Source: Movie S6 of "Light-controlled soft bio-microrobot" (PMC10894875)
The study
The authors use the single-celled, flagellated, photosensitive alga Euglena gracilis as a soft living microrobot ("Ebot"). They test how blue LED light (450 nm) of different intensities and durations affects its swimming and body shape, and whether it can be used in confined spaces.

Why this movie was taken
It compares cells in a 2D restricted channel (uncovered, microfluidic, made in PDMS) with and without light. After a title card, two panels are stacked: top "Without light", bottom "With light" (3000 lx in the text). Both are transmitted-light colour views labelled 40X; no fluorescent marker is described. The dark lines are the channel walls, wide at both ends and narrow in the middle. Red dashed arrows are added marks for direction of travel. The text gives the channel as 5 µm wide and 100 µm long, but a figure legend says 10 µm wide. Cells average 50 by 9 µm in the paper. Printed scale bar 10 µm. Frame interval and playback speed are not stated.

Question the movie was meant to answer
How does a Euglena cell behave, in shape and position, in a narrow channel with and without light?

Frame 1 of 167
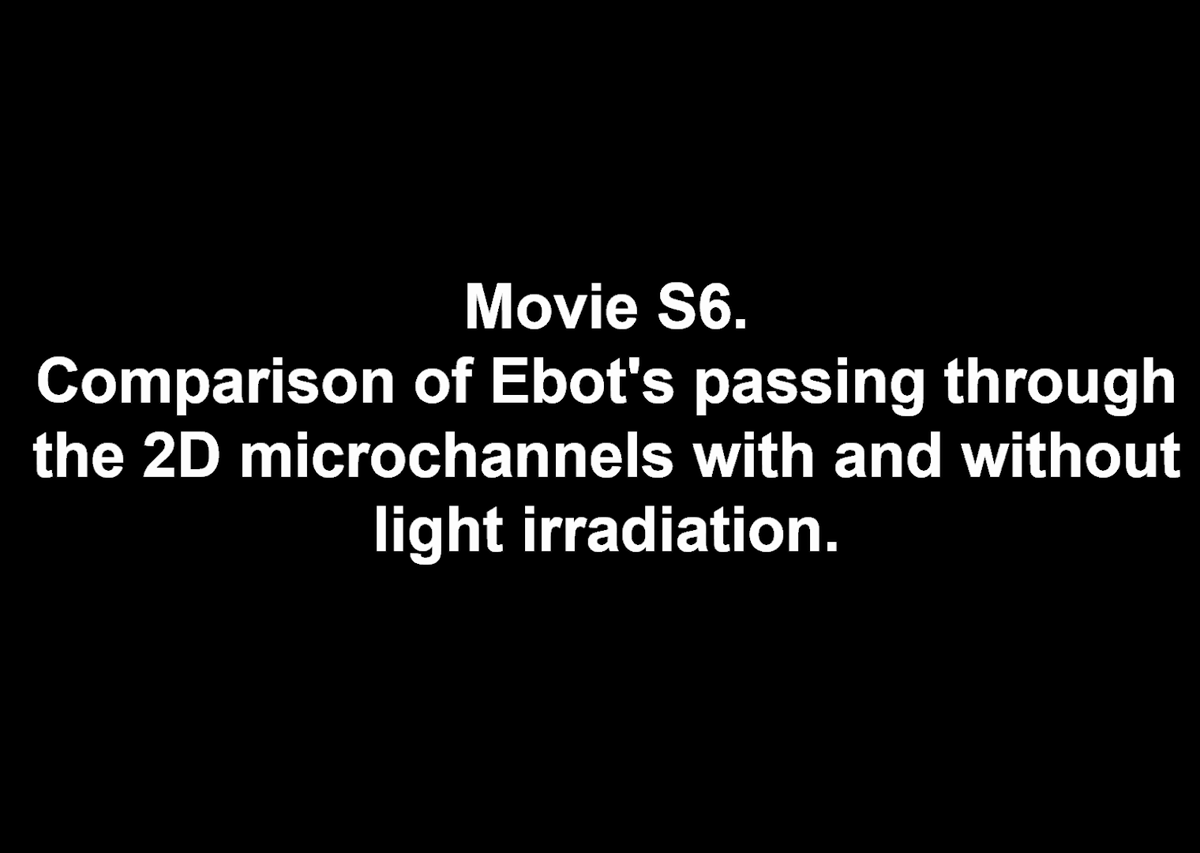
Euglena gracilis is a single cell that can both swim and change shape, and this experiment asks which of these it uses in a passage about as narrow as its own body. In open water, one long flagellum emerging from the front pulls the cell forward while it rolls about its long axis. Beneath the plasma membrane lies the pellicle, a coat of interlocking protein strips lined by microtubules. In other work on euglenids, sliding between neighbouring strips lets the body round up, bulge and lengthen again, a movement called metaboly, and close confinement can trigger it.

Blue light is sensed next to the flagellar base, where photoactivated adenylyl cyclase makes cAMP; the eyespot shades this sensor as the cell rolls. A sudden rise in blue light is known to change flagellar beating and make the cell turn, and strong light can also bring on rounding. A cell averaging 9 µm across should fit tightly in a channel reported as 5 or 10 µm wide, so either the walls or the light could alter its shape, and the unlit cell is the needed comparison.

This frame holds only the title, so no cell is visible and its starting shape, position and motion are still unknown.

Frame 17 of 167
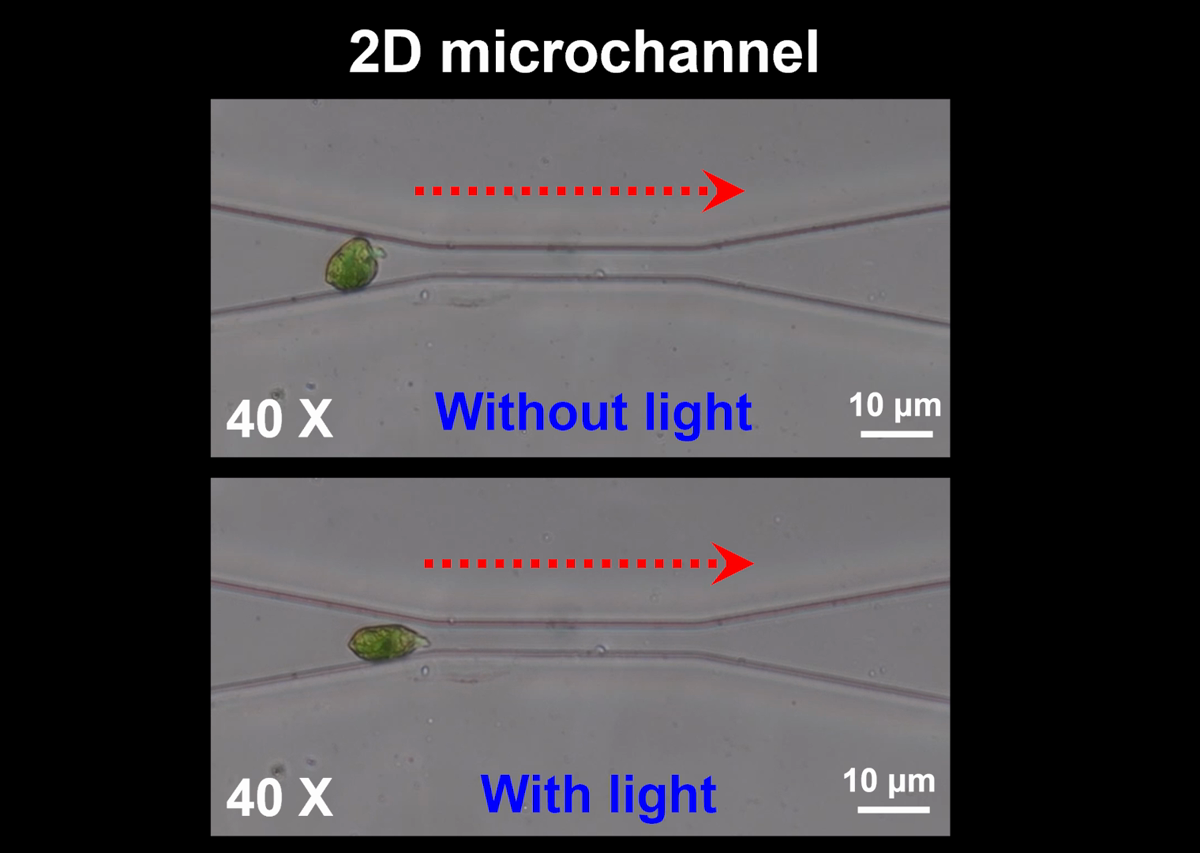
Both Euglena cells are at the mouth of the constriction, already shortened by different amounts. The unlit cell is rounded up and spans the funnel from wall to wall, with a small pale protrusion toward the narrow part. The lit cell is spindle-shaped, lies along the channel axis and has its tapered, pale tip at the entrance. Chloroplasts fill most of each body; the pale tip is probably the chloroplast-poor front end, where the flagellum emerges.

The pellicle strips have probably slid to make the unlit cell short and wide, but one frame cannot show whether light, wall contact or a passing phase of metaboly explains the difference. Neither cell's movement can be judged yet.

The printed bar would make the narrow part under 40 µm long; its proportions fit 10 by 100 µm better. On that scale both cells are still well short of 50 µm, and the rounded one is nearly twice the channel's width, so it must narrow to enter.

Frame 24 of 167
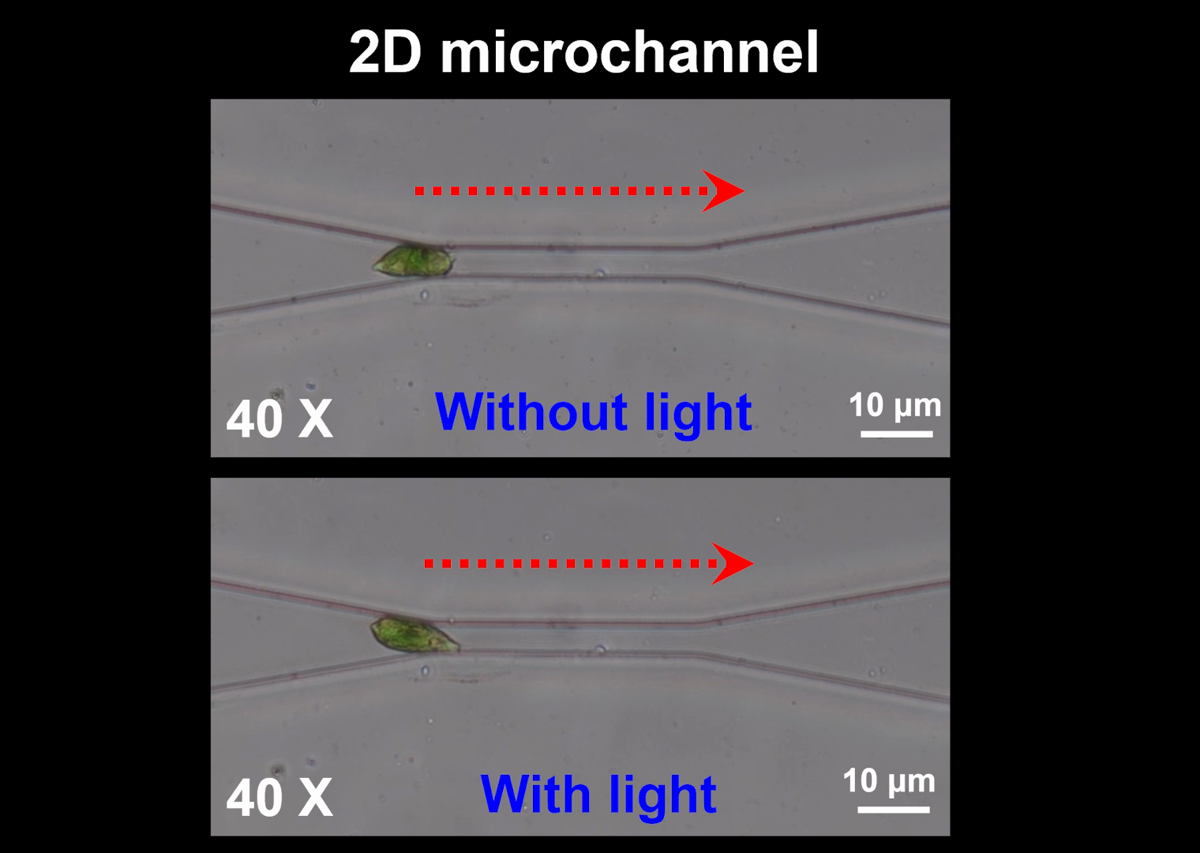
The unlit Euglena enters by metaboly, so its rounded shape was a passing phase. It first narrows and pushes a pale, chloroplast-poor neck into the constriction while its rear stays put, nearly doubling its length. The rear then draws up, and the neck fills with chloroplasts until a blunt front occupies the entrance and the rear tapers. Sliding pellicle strips are probably squeezing the cytoplasm forward at roughly constant volume, with wall contact giving purchase, although the flagellum could add pull and cannot be resolved.

The lit cell keeps its spindle shape and length and moves forward less than half as far, then almost stalls. It has tilted, with its body against one wall and its tip toward the other. Its widest part, slightly broader than the channel, is probably catching at the entrance. No blue light is visible on it in this stretch, so its poor fit, or simply having started in a different shape, explains the stall better than a light response does.

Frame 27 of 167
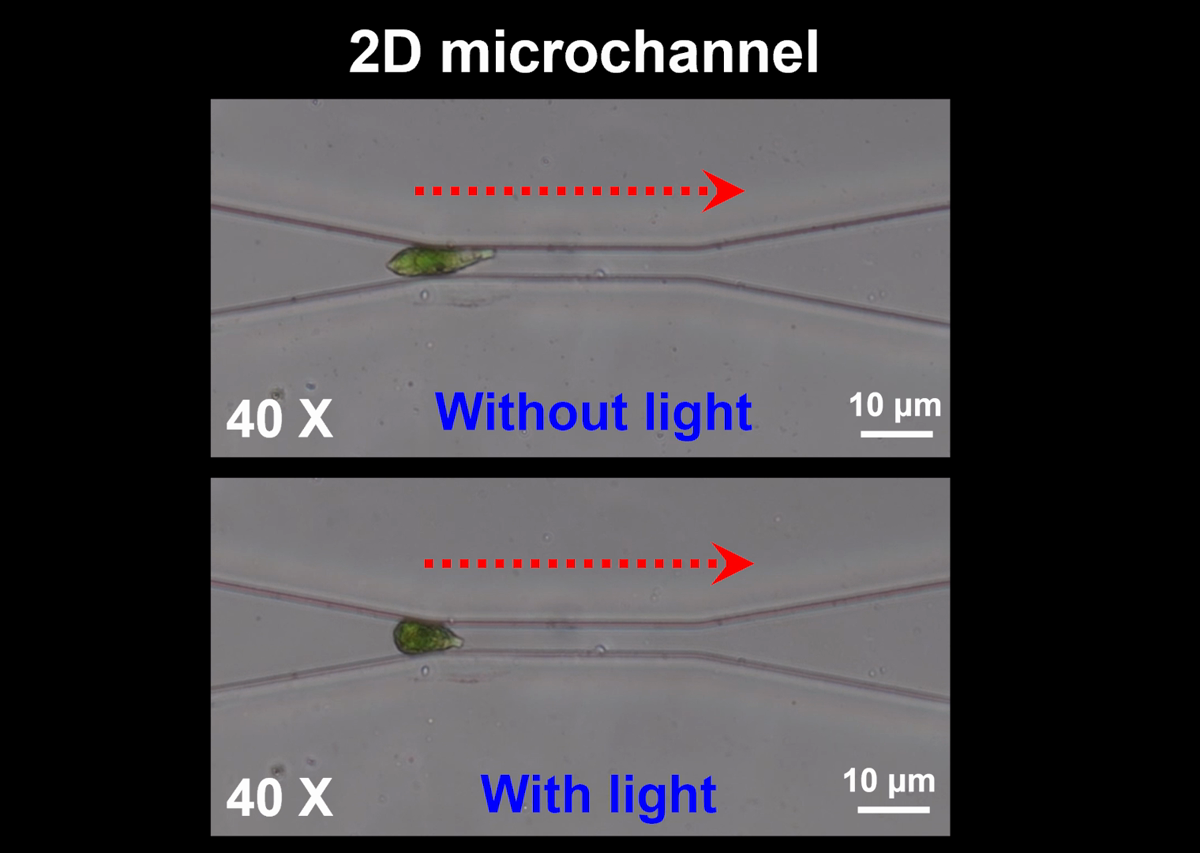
The blue light now comes on over the lit Euglena and is off again by this frame, and the cell answers by contracting. It is still spindle-shaped when the light appears, then shortens by about a fifth as its rear draws up and swells to fill the funnel, while its pale tip stays at the entrance. Photoactivated adenylyl cyclase may raise cAMP and, through steps not well established, trigger pellicle sliding and rounding. Wall contact or spontaneous metaboly could do the same, since the unlit cell was also round earlier; the timing favours light but cannot prove it.

The unlit cell begins a second extension, lengthening by about a third as a slender pale neck slides along one wall into the constriction and the rear follows only slightly. This repeat supports stepwise metaboly.

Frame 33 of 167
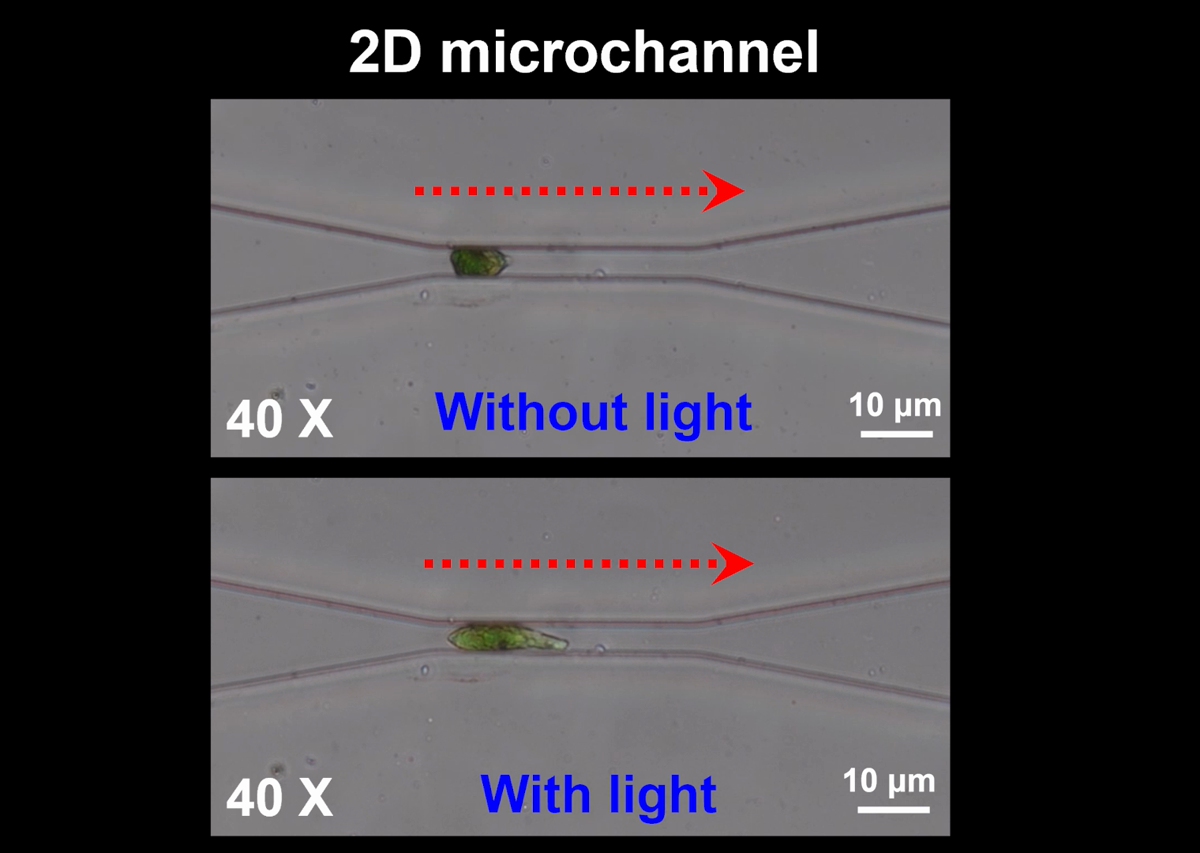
Both Euglena cells now move in by metaboly, with roles reversed. The lit cell reverses its contraction with no blue light visible: it lengthens by about two-thirds and narrows, pushing a pale neck into the constriction while its rear follows half as far, so the whole body is now inside. Sliding pellicle strips are probably turning width into length. Nearly half of its forward movement comes at the end, once it is elongated and hardly lengthening any more, so it also glides; flagellar pull is the likely drive, though it is unresolved.

The unlit cell draws its rear in and extends its neck again, then abruptly loses almost half its length between the last two frames. Its rear jumps forward as its tip pulls back, leaving a plug that fills the channel from wall to wall. Pressing on both walls could anchor the next extension, but the retreating tip shows that contraction itself is not pure forward progress.

Because the unlit cell contracts more strongly without light, the lit cell's single earlier contraction is weak evidence for a light response on its own.

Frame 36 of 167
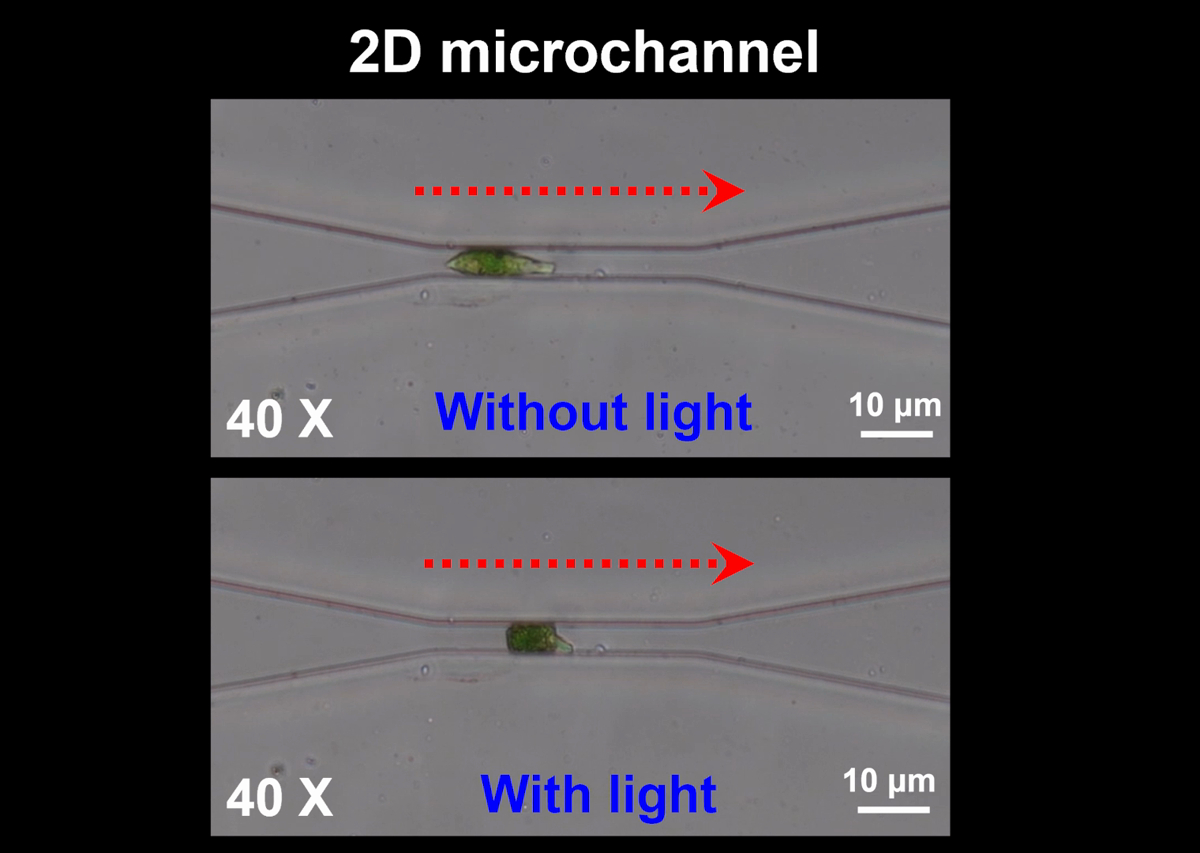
The lit Euglena contracts during a second blue pulse, which strengthens the link to light. It is first still elongated and has moved forward with little change in length, by swimming or sliding. With the light on, it shortens by over a quarter from both ends, its rear drawing forward as its tip pulls back. By the first frame without light its rear has drawn up further, and it has lost about two-fifths of its length to become a blunt plug filling the channel, with a small pale tip against one wall. How much of this last step fell after the light went off cannot be told between two frames. Pellicle sliding probably turns length into width until the walls stop it, and cAMP could be the trigger. The unlit cell's similar contraction means spontaneous metaboly is not excluded.

The unlit cell re-extends by about four-fifths. Its pale neck advances but its rear first slips slightly back, so the earlier plug was an imperfect anchor. It then shifts forward at constant length, which shape change alone does not explain; flagellar pull or sliding may contribute.

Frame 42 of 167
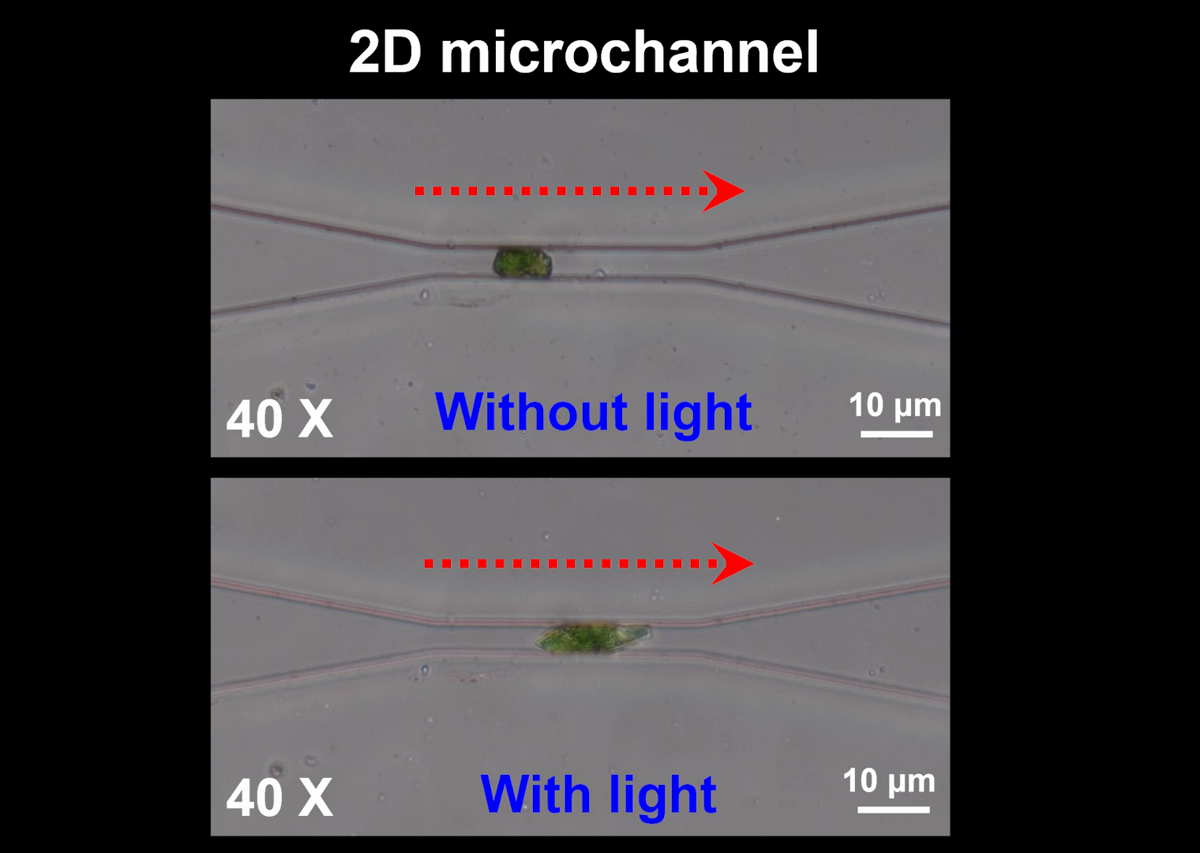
Inside the constriction, both Euglena cells now gain most of their ground while keeping a nearly constant length, so metaboly alone does not explain their progress. With no blue light visible, the lit cell quickly re-extends by over half, most of it within one frame of its most contracted state; its neck advances while its rear slips back. The elongated body then moves steadily forward by about two-fifths of its length. Its pale tip crosses from one wall to the other, as does the unlit cell's, consistent with rolling about the long axis. The flagellum probably pulls both cells along, although it is unresolved and fluid flow could contribute.

The unlit cell moves forward more slowly, with a brief drawing-up of its rear that partly reverses. It then abruptly contracts by about two-fifths into a plug. Its rear advances and its tip retreats by similar amounts, so contraction gains almost no ground. This second strong contraction in the channel without light shows that blue light is not required. The lit cell, however, has stayed elongated throughout this dark stretch, so both of its own contractions so far have come with pulses.

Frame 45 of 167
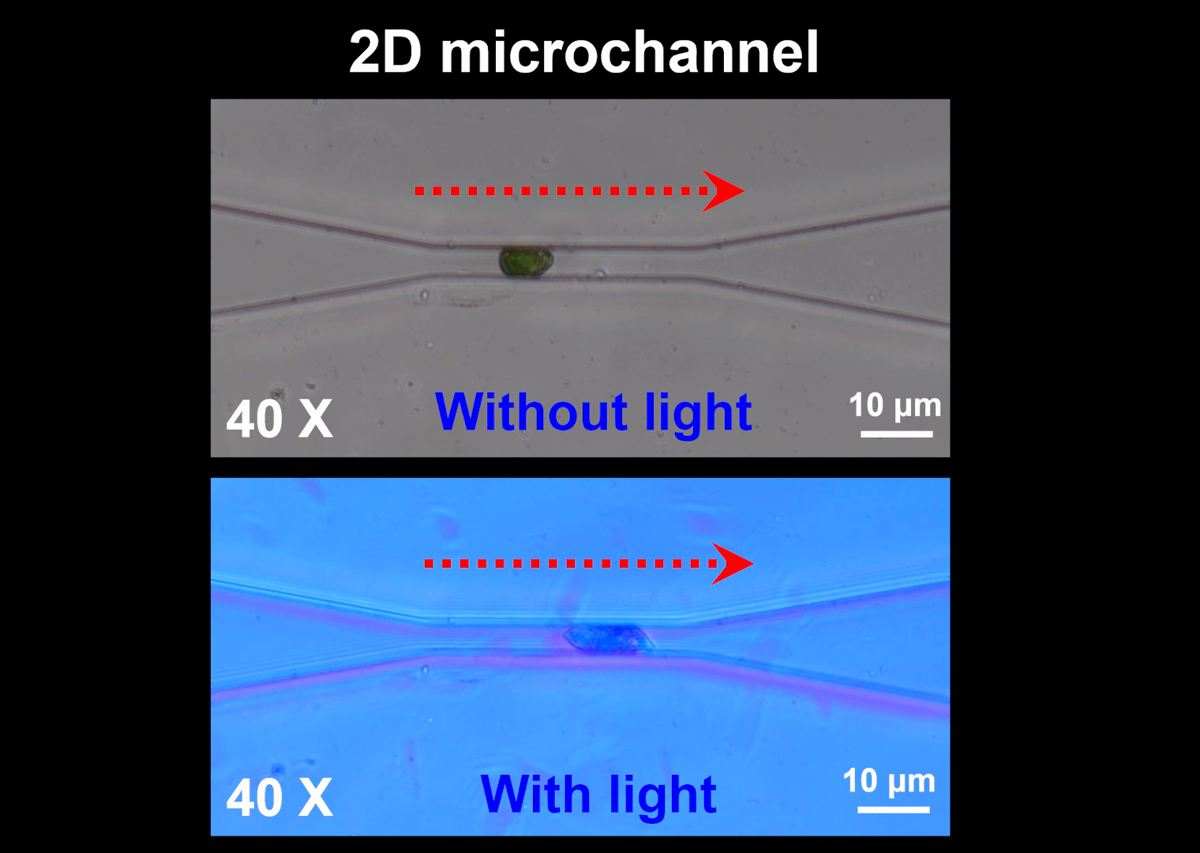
The lit Euglena begins a third contraction during a third blue pulse. It is still fully elongated and creeping forward when the light appears, then shortens by about a fifth: its rear draws up first, then its tip pulls slightly back and shifts toward the opposite wall as its front blunts. Sliding pellicle strips are probably turning length into width, with cAMP a possible trigger. The delay is compatible with signalling before shape change.

All three visible pulses have now accompanied shortening, and re-extension followed the first two once the light was off. Light may trigger or time a contraction the cell can also make spontaneously.

The unlit cell completes such a cycle without light. It re-extends by about half, its neck advancing as its rear slips back, then abruptly contracts into a plug almost where it began. When both ends move this symmetrically, metaboly gains almost no ground; net progress probably needs uneven wall grip or flagellar pull.

